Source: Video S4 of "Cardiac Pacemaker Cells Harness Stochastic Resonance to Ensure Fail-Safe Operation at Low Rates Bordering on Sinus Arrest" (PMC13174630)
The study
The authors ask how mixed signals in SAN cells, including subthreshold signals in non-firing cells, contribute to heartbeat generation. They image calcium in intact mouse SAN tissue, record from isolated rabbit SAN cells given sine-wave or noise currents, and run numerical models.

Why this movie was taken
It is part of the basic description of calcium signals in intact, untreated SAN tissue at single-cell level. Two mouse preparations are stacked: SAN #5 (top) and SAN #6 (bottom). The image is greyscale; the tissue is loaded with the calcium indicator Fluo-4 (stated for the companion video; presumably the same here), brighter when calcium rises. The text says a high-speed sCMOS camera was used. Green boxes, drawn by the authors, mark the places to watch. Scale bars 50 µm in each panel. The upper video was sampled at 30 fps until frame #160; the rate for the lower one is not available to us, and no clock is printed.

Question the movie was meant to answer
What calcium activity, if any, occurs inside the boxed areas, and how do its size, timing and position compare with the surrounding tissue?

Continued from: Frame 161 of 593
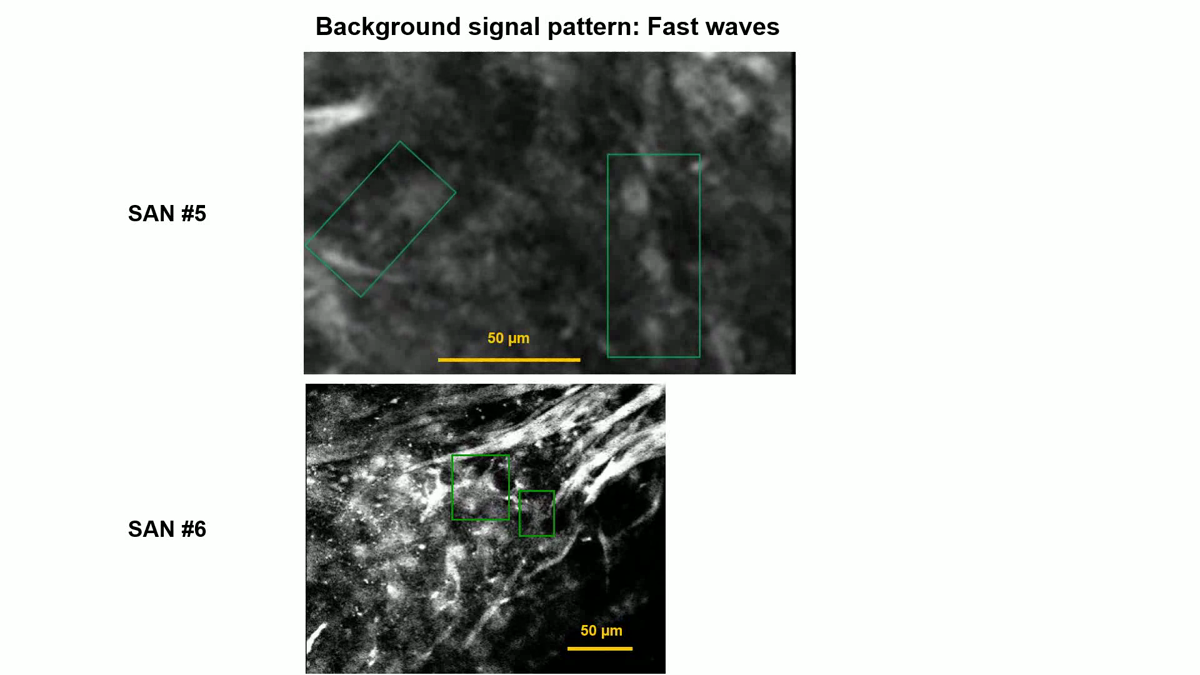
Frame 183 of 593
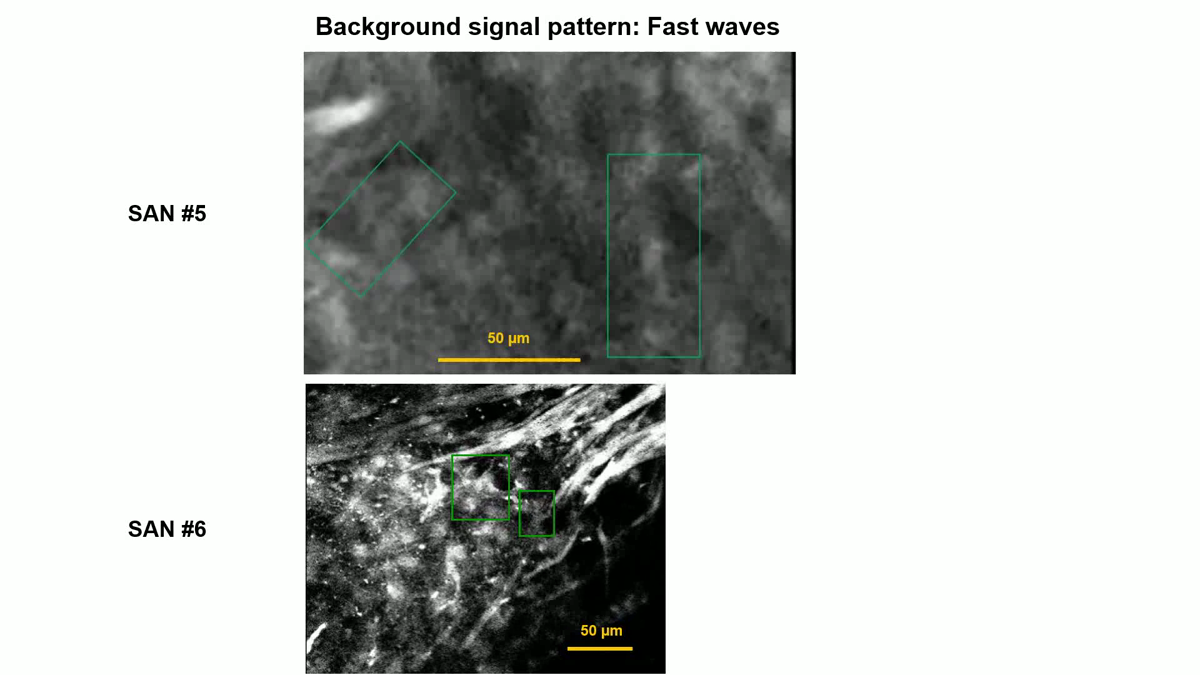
The cell in SAN #5's right box again fires from two distant sites, but nothing shows their waves meeting. The tissue fires at 162. Around 168-171 calcium creeps from the middle site toward the shorter end; at 172-173 the middle site is bright again, and a patch about 28 µm away near the long arm's far end is bright at 173-176, with the stretch between dark. The joined-up picture at 177 is not the next moment: from 177 the SAN #5 recording starts again at its first frame, so 177-179 repeat frames 1-3 and the beat at 180 repeats the one at 4. This pass therefore holds 11 distinct beats, about 16 frames apart.

The tilted box shows no clear release here.

SAN #6 runs on without restarting. Calcium in one of the branched cell's processes at 160-164 moves about 10 µm inward to the body by 170, then fades by 175 without igniting the cell. The shared beat at 178 is followed by a real ignition: the hub brightens from 181 and spreads by 183. The same cell thus produces both failed inward spread and full events. The smaller box's cell peaks near 167.

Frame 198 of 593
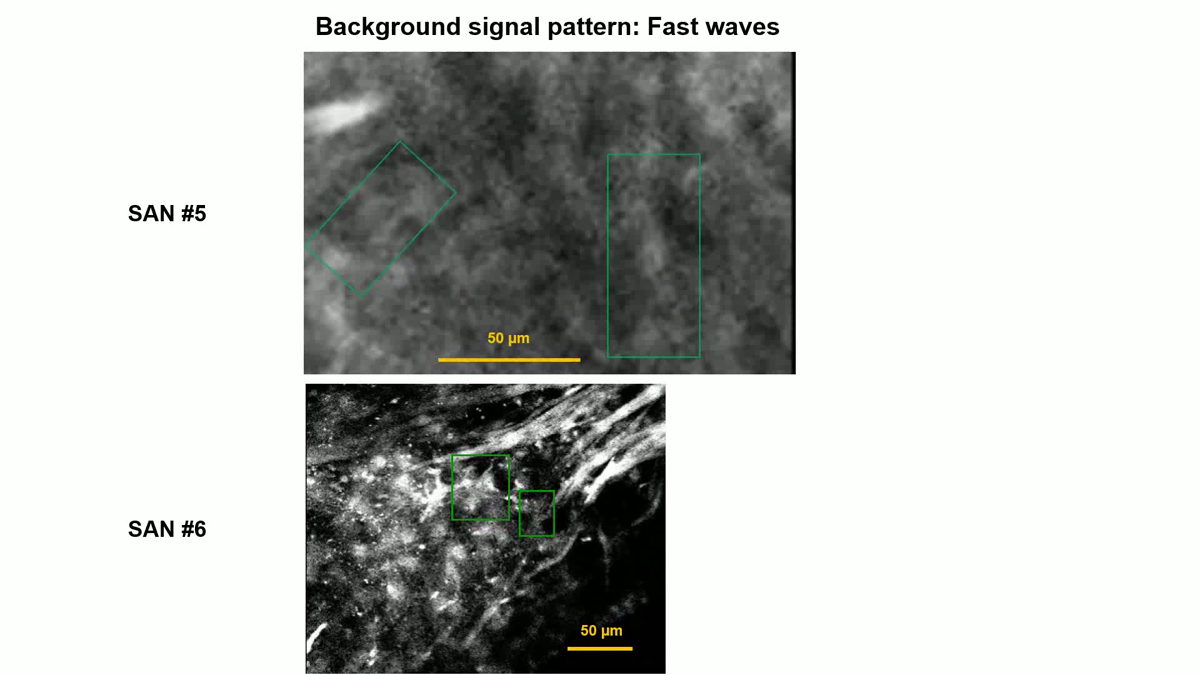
SAN #5 gives no new biology here, because frames 184-198 replay 8-22: the middle site after the beat, the two-way wave in the longer arm at 189-193, and the beat at 195.

In SAN #6 the branched cell in the larger box completes a full calcium event between shared beats. Its hub, lit since 181, brightens to a maximum near 189 while calcium extends into the process facing the strands and the one nearest the smaller box. From 194 the hub fades as the far side of the body and the opposite process light, so release moves through the cell rather than rising everywhere at once. The hub takes about ten frames to peak and stays above half-maximum for about 16, whereas the strands peak within about three frames and recover by 185. That contrast fits spreading store release, probably through ryanodine or IP3 receptors, better than an abrupt action potential.

The smaller box's cell rises late after the beat too, peaking near 190 and then declining.

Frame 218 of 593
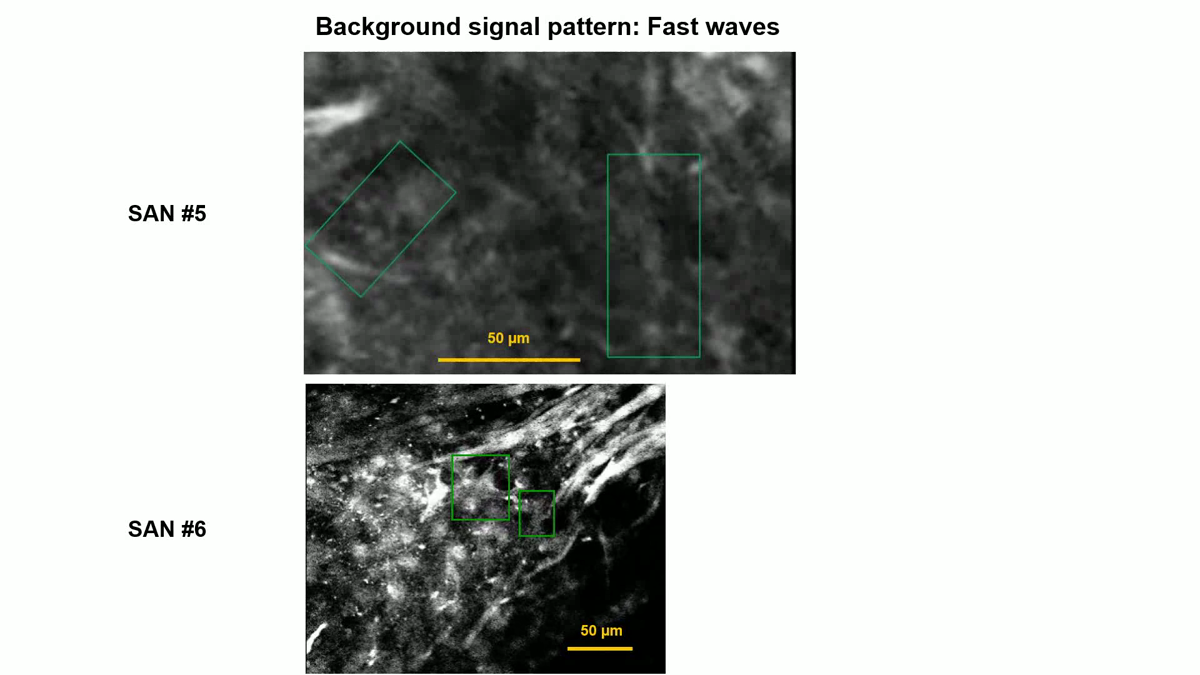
The branched cell in SAN #6's larger box sits out the next shared beat. The strands and meshwork fire from 201, but the cell's body keeps fading; only patches in one process and near the process facing the strands remain, and they shrink by about 212. Its last large event began after the beat at 178, so release after alternate beats still holds. Receptors or stores that need more than one cycle to recover would explain this, as would a slower oscillator of its own. By 216-218 only a small spot lies beside the process nearest the smaller box.

The smaller box's cell does not skip. It rises after the beat and peaks near 211, several frames after its surroundings, so neighbouring sites follow the same tissue rhythm by different rules.

In SAN #5 the recording still repeats its first pass: the release at 204-209 and beats at 195 and 211 are those already seen near 28-34, 19 and 35. The long quiet at 215-218 is the earlier one at 40-42, not a new variation.

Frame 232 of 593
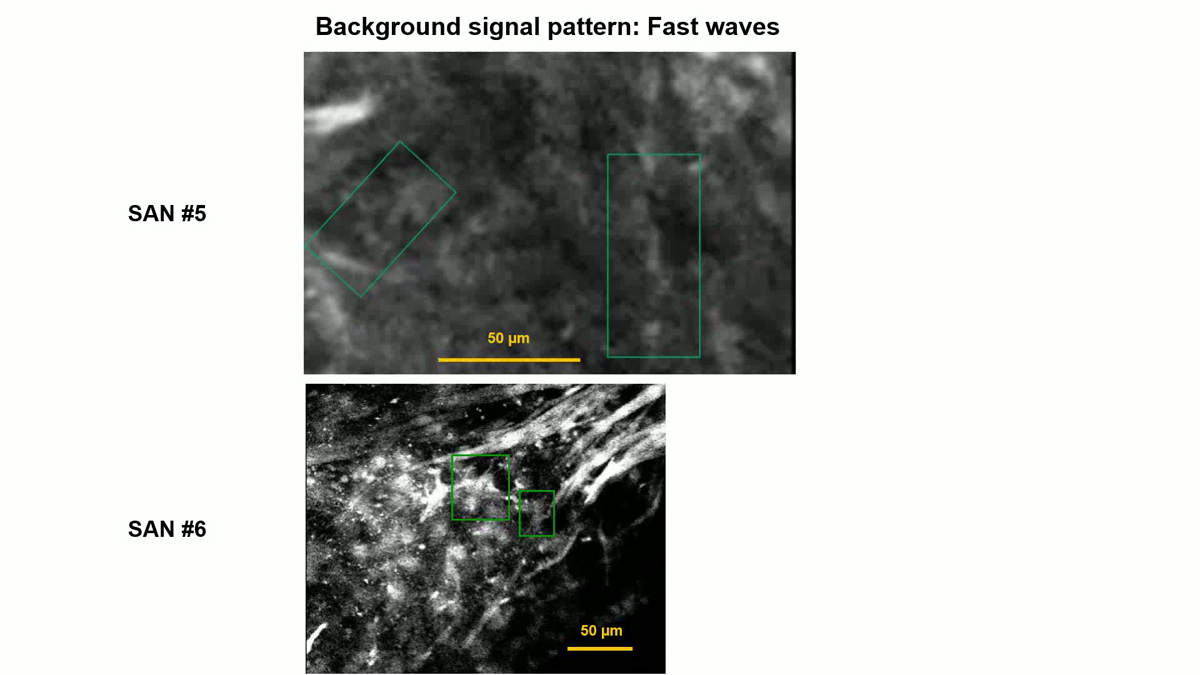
The branched cell in SAN #6's larger box ignites again, on schedule after skipping one beat. A small spot beside its process is the main local signal at 219-221, just before the shared beat at 221. The process then lights by 223 and the hub by 225, while the gap between them is still darker; by 228-230 both are bright, the opposite process is lit, and by 232 they are joining across the body near the event's peak. Several release sites within one cell therefore start almost together and fuse, which is more complex than a single wave. The spot before the beat hints that local release can prime the cell, but the beat itself may be what brings the sites to threshold.

The smaller box's cell is still rising at 232, as shared calcium nears its resting level.

SAN #5 replays 44-56: the middle site at 219-221, two flanking patches at 224-226 and the beat at 227. It adds no independent evidence about whether the cell's release affects the beat.

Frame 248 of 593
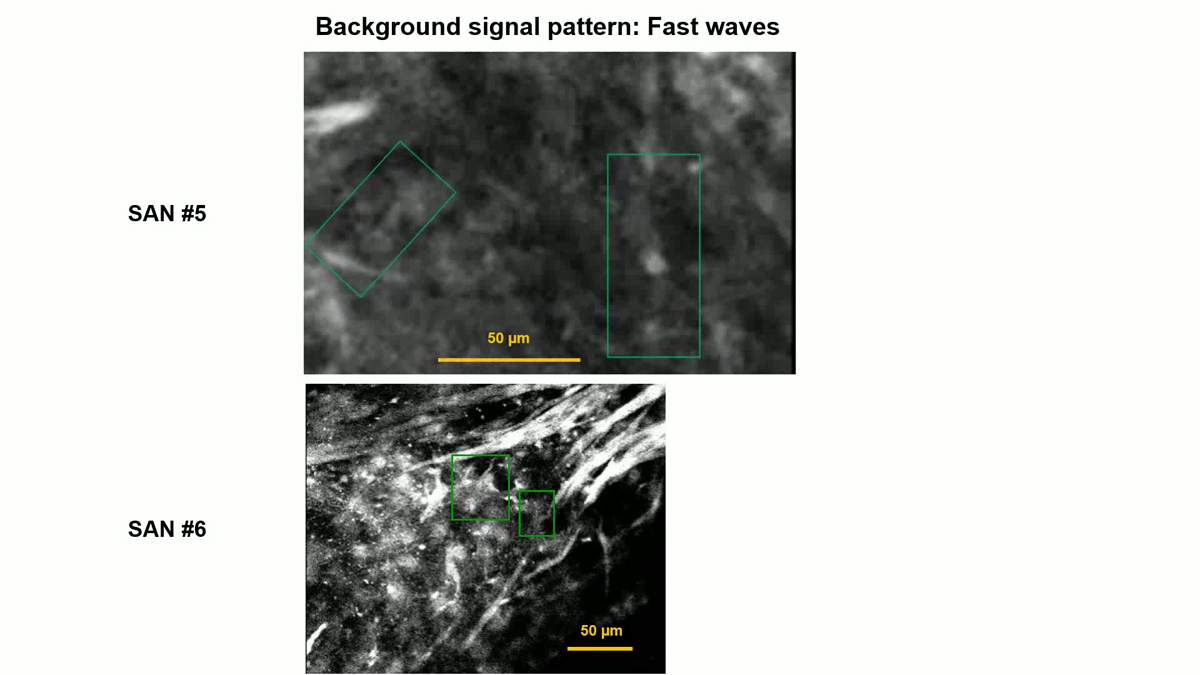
The branched cell in SAN #6's larger box carries its event from hub to periphery and then lets it decay. At 234-236 calcium fills the body and the arm on the far side from the strands; by 240 the hub is weakening, and at 244-248 mainly a patch near the process facing the strands is left. The shared beat from 245 raises strands and meshwork but not the cell's body. This is again the beat it skips, so the cell fires roughly one large event for every two beats. Decay is presumably SERCA and plasma-membrane removal, acting while release sites are refractory.

The strands' brief change at 248 is that shared calcium transient; their position barely changes.

The smaller box's cell peaks near 234, well after its surroundings.

SAN #5 replays 57-73, with the two release sites at 233-241, the beat at 242 and the middle site at 247-248.

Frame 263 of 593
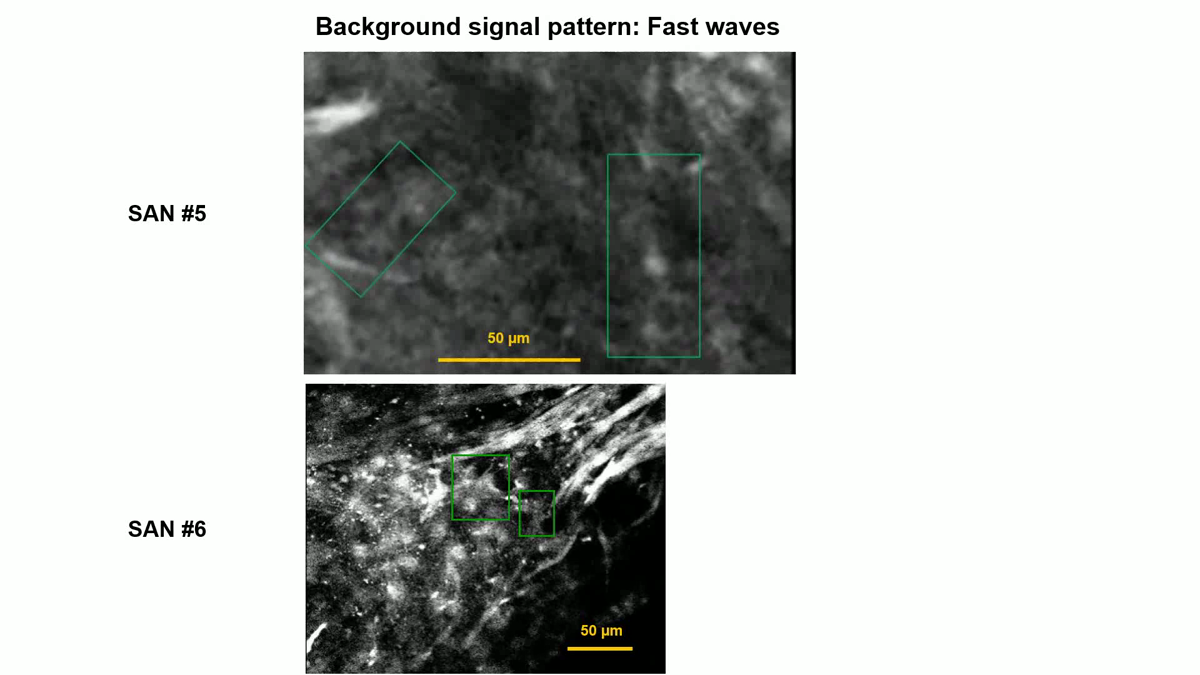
SAN #6's branched cell rests through the beat it skips. After the shared transient that began at 245, the remaining patch near the process facing the strands fades by about 255, and from 251 onward the only clear signal is a small, steady spot beside the process nearest the smaller box. That spot stays in place and does not spread, so release there is too weak, or its neighbours too refractory, to start a wave. The rest of the body is near its lowest level by 260.

The smaller box's cell shows a further slow rise, peaking near 255, and falls again. One event per beat there, against one per two beats in the larger box, is a difference between cells within about 50 µm of each other.

SAN #5 replays 74-88: the two-way wave from a source far along the longer arm, the beat at 257 and the middle site's return by 263. The second source I see here is real, but it is the same event, not a repeat.

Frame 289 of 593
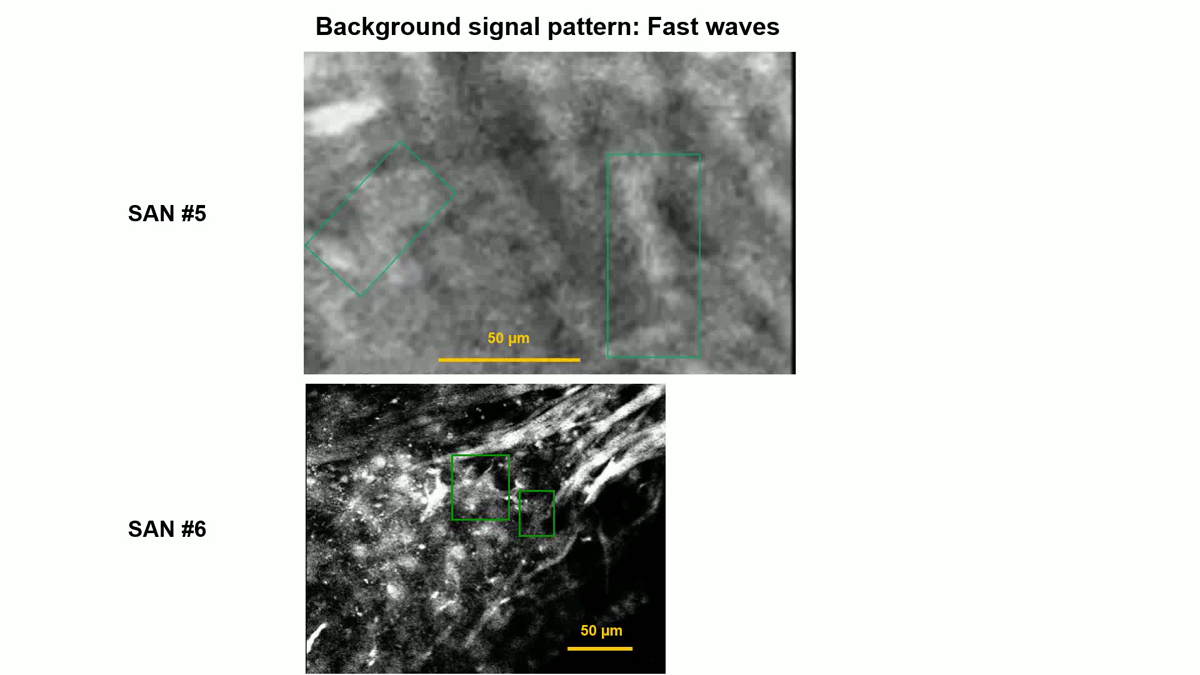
The branched cell in SAN #6's larger box fires another full event after the shared beat at 269. The process on the side away from the smaller box and the hub light together by 271-274, the body peaks near 279-280, and calcium then moves outward: at 284-288 the hub fades while the process facing the strands and the far side of the body stay bright. Just before the next beat, at 288-289, the process nearest the smaller box lights as well. The starting point differs from the previous event, when that last process lit early, so the cell has several possible initiation sites rather than one fixed pacemaker spot.

The smaller box's cell follows the same beat and peaks near 280.

SAN #5 replays 89-114: the interval with almost no release, the beat at 272, the middle site and separate long-arm patch at 280-288 and the beat at 289. The apparent regularity of its rhythm here is therefore the first pass seen again.

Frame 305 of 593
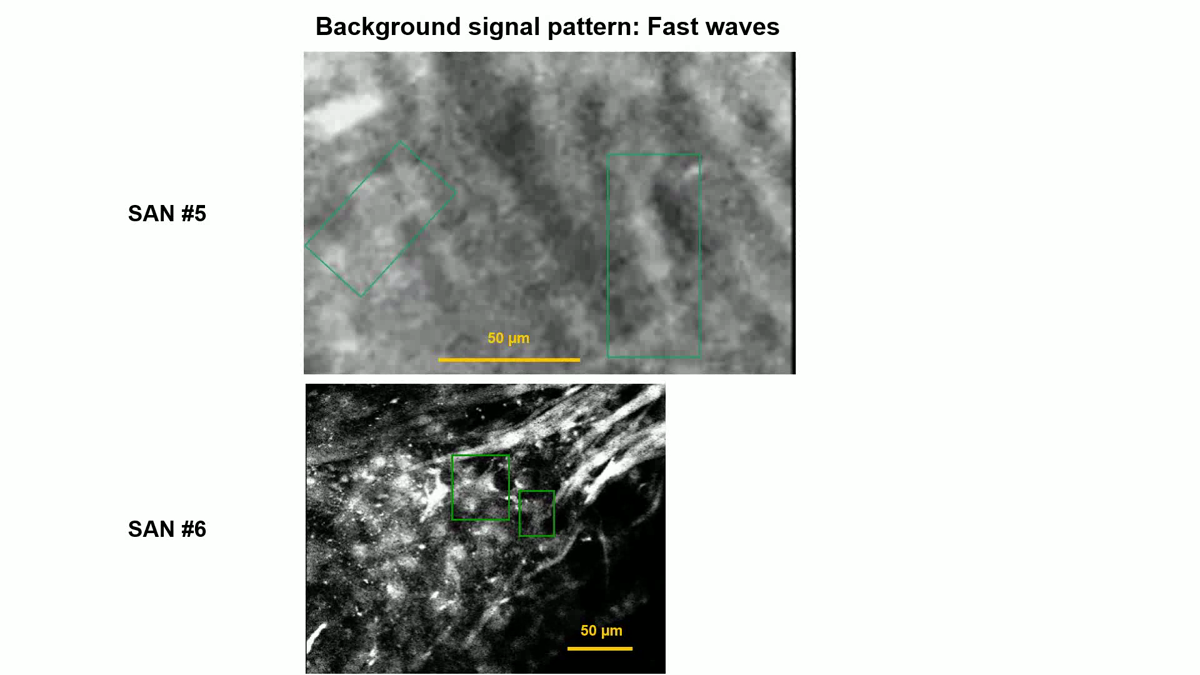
SAN #6's branched cell breaks its pattern by releasing again on the beat it usually skips. The shared beat starts at 291, and the process nearest the smaller box, already bright at 290, joins the adjoining side of the body by 294-300. This second event covers under two-thirds of the area of the last full one and leaves most of the hub uninvolved, then shrinks by 303-305. Sites that were quiet during the earlier part of the last event had probably recovered, while the hub had not, so refractoriness seems to be local rather than shared by the whole cell.

The smaller box's cell rises again and is near its peak at 303.

SAN #5 replays 115-130, ending with the near-simultaneous release along the long arm at 302-303 and the beat that starts at 304. It is the same event as at 127, so it does not show that abrupt release is common.

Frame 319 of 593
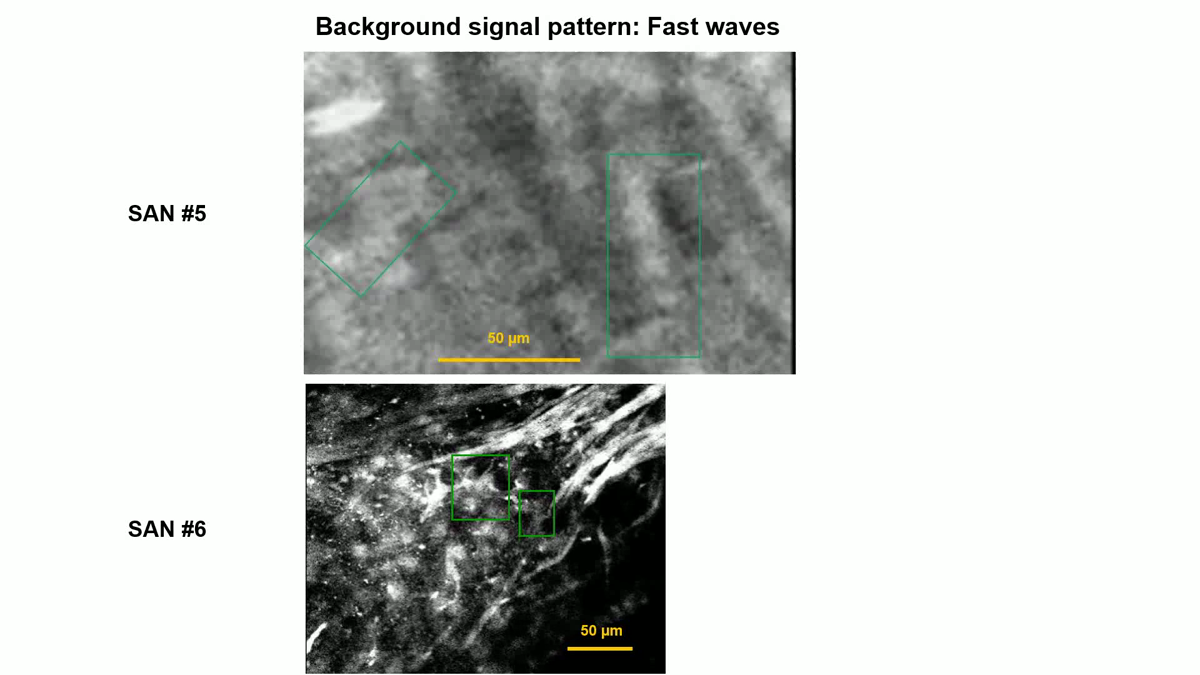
The branched cell in SAN #6's larger box ignites from one of its processes. The patch left from the extra release fades by 309. The process on the side away from the smaller box lights at 309-312, before the shared beat at 314, and calcium then reaches the hub by 317-319, where it grows. Spread along the process into the body fits calcium recruiting release channels in sequence, although the beat arrives in the middle of it and may supply the extra drive. The partial event on the previous beat did not delay this one, which supports recovery being set separately at each site.

The smaller box's cell is at its lowest after this beat, with no rise yet by 319.

SAN #5 replays 131-145: the middle site at 310-313, spread toward the shorter end, the long-arm patch at 316-318 and the beat at 319.

